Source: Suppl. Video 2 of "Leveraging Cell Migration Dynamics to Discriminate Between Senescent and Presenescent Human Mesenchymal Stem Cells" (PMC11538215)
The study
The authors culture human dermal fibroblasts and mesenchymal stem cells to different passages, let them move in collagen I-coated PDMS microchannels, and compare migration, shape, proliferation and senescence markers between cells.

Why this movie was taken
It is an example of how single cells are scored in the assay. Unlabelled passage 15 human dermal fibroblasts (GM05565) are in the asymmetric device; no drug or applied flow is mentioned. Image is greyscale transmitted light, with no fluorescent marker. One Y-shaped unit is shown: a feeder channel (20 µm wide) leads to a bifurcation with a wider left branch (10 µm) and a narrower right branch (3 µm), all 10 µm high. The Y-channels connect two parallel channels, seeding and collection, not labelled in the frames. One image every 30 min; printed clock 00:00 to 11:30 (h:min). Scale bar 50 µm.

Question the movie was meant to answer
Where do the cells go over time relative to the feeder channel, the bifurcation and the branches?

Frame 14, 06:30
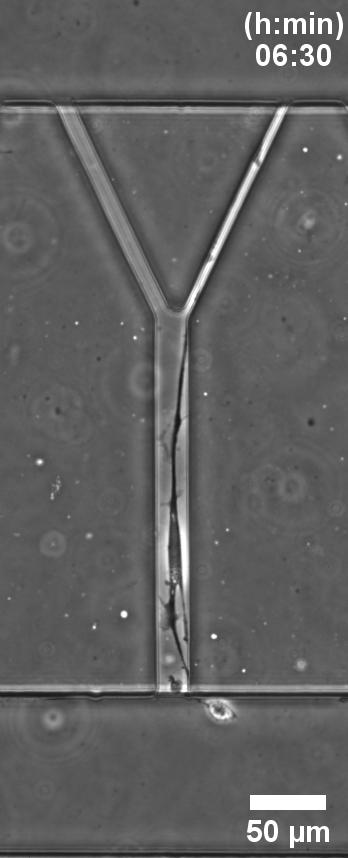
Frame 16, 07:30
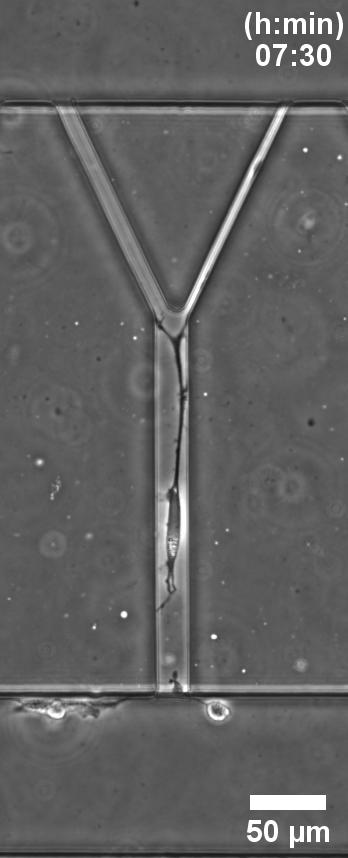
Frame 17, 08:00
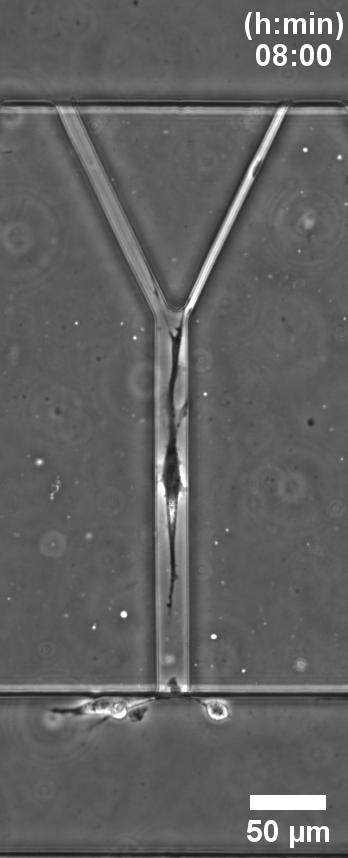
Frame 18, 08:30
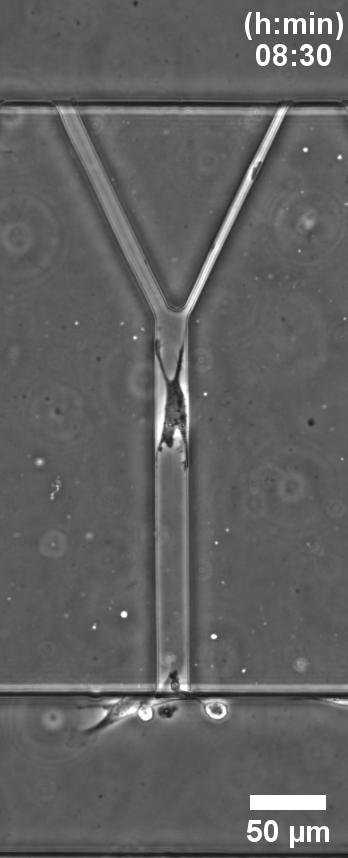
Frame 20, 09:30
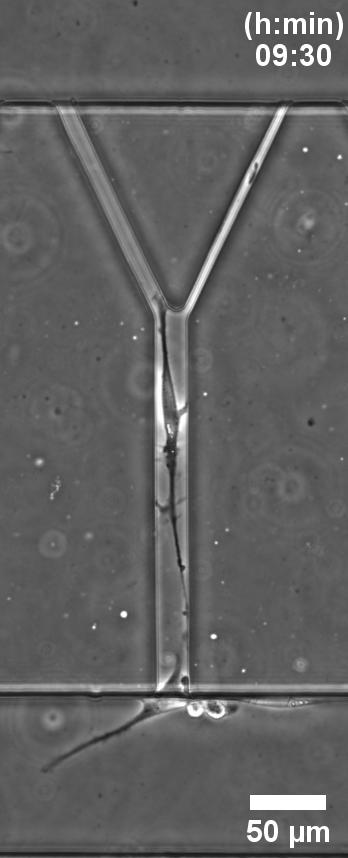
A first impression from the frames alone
A fragment remains in the narrow branch after the process disconnects, then becomes more compact and broken up. Seen: from about 06:30-07:00 a small dark body sits where the process tip had been, and it stays nearly in place while the fibroblast recoils and leaves the feeder. Later it looks more rounded or ring-like, then broken up. Inference: the cell probably lost a piece of cytoplasm by breakage of a confined, adhered process, leaving an anucleate remnant. If so, thin-branch sampling costs the cell material and can leave a marker in the channel that later cells meet.

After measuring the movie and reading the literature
Fibroblast leaves a fragment in a narrow channel
One of two filmed skin fibroblasts that reached an arm into a 3 µm channel later backed out and left a piece about 12-16 µm long behind; when and how the piece separated could not be seen.

What could not be tested comes first. There is no membrane, cytoplasmic or nuclear marker, and frames are 30 min apart, so neither breakage nor the absence of a nucleus is shown. The one test of a thread in the narrow branch is inconclusive. The event was seen in 1 of 2 cells.

This fibroblast put a long process into the 3 µm branch, kept its body in the feeder, and finally left by the way it came. Something stayed behind, and it came from the process. The branch is clear in frames 1-8; the farthest dark part then reaches 39, 70, 81, 98 and 128 µm in successive frames, falls back to about 108 µm by 07:00, and drifts only another 6 µm by 11:30. Old debris and entry from the collection side are unlikely. Image drift is under 2 px.

The time of separation is open. The visible process in the branch shortens from 06:30, and the cell's last visible arm to the branch mouth is present at 08:30 and absent at 09:00. But the middle of the branch shows no resolved link in several earlier frames, including one in which the tip was advancing. The fragment may have separated before the cell let go.

The shape claim is weaker than stated. At a fixed threshold the piece lengthens from 12 to 16 µm; at a relative threshold it lengthens to 14.5 µm and then shortens to under 12. It becomes lumpy, but is a single object in two of its last three frames at all relative thresholds, so progressive break-up is not shown. Late background stripes and thread signals that depend on the chosen background limit the faintest readings.

The best explanation is that the adhered far end of the process separated and stayed. Early separation with independent movement is less likely but not excluded. A hidden link after 09:00 is unlikely, because the piece does not follow the departing cell.

In the companion movie a shallower process left no lasting piece; two cells cannot show whether depth matters.

The five figures and the Methods do not report fragments, and the text searches found none; the supplementary slide file was unavailable. The nearest paper opened shows dendritic cells rupturing at channel junctions when microtubules are lost. What remains new is one untreated, adherent fibroblast that left a nearly stationary tip in a narrow branch. For the assay it shows only that a cell with its body restricted to the feeder had reached most of the way through the branch.

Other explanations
1. Early separation (by about 06:00) with the piece then moving on its own: about 0.1. For: the tip body advances between f12 and f13 with an unresolved link. Against: process still fills the first 26-43 µm at f13-15; links are often unresolved. Not excluded.
2. Unresolved tether to the cell persisting to the end: about 0.07. For: links are below resolution, slow drift. Against: the arm is gone at f19, feeder at background f21-24, and the piece does not move with the cell.
3. Retraction-fibre deposit or migrasome-like body: about 0.05. Main body far exceeds the about 2 µm quoted for migrasomes; the small beads at 60-63 µm may be of this type.
4. Debris or entry from the collection side: about 0.03. Against: clean branch, f1-8, and stepwise arrival from the feeder.
5. Drift, focus or display artefact: <0.01. Drift under 2 px; late background stripes exist but lie elsewhere.

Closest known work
Nearest: PMC7265309 (opened, passages). Dendritic cells at branching channels retract all but one protrusion; with microtubules depolymerised, competing protrusions keep going until the cell ruptures into motile pieces. Same: junction, several arms, loss of a piece. Differs: drug or mutation, amoeboid cells, motile pieces. Left as new: an untreated adherent fibroblast leaving a nearly stationary tip piece in a 3 µm branch, 1 of 2 cells.
PMC10723291 (opened, passages): C. elegans distal tip cell sheds an enucleate patch on Rac-pathway loss; in vivo, mutant.
PMC11473597 (opened, passages): migrasomes about 2 µm and retractosomes 50-250 nm from retraction fibres; much smaller, at the rear.
PMC12757058 (opened, keyword passages): branched macrophages and endothelial cells; no fragment loss in the passages returned.
PMC6750930 (not opened, abstract): about 30 nm membrane particles left by macrophage protrusions.
PMC13419584 (not opened, abstract): neutrophil cytoplasts in lung capillaries.

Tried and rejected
Separation at 06:30-07:00: neither confirmed nor excluded. In my first version I took the 08:30-09:00 loss of the arm as the separation time; withdrawn, because gaps in the branch exist earlier. Steady compaction: not robust (threshold-dependent). Progressive break-up: not shown (f22-23 single). Beads at 48 µm (f18) then 60-63 µm (f19-24) as tether recoil: identity cannot be followed at 30 min. Dark dot in the left branch at f21-23 as a second remnant: it moves and is gone at f24, so probably a loose particle. First activity threshold was inflated by the cell in its reference frames; replaced by a check. Automatic body track in the feeder jumped (228 µm at f19) and was not used. Comparing depth with fragment loss: not possible with two cells.

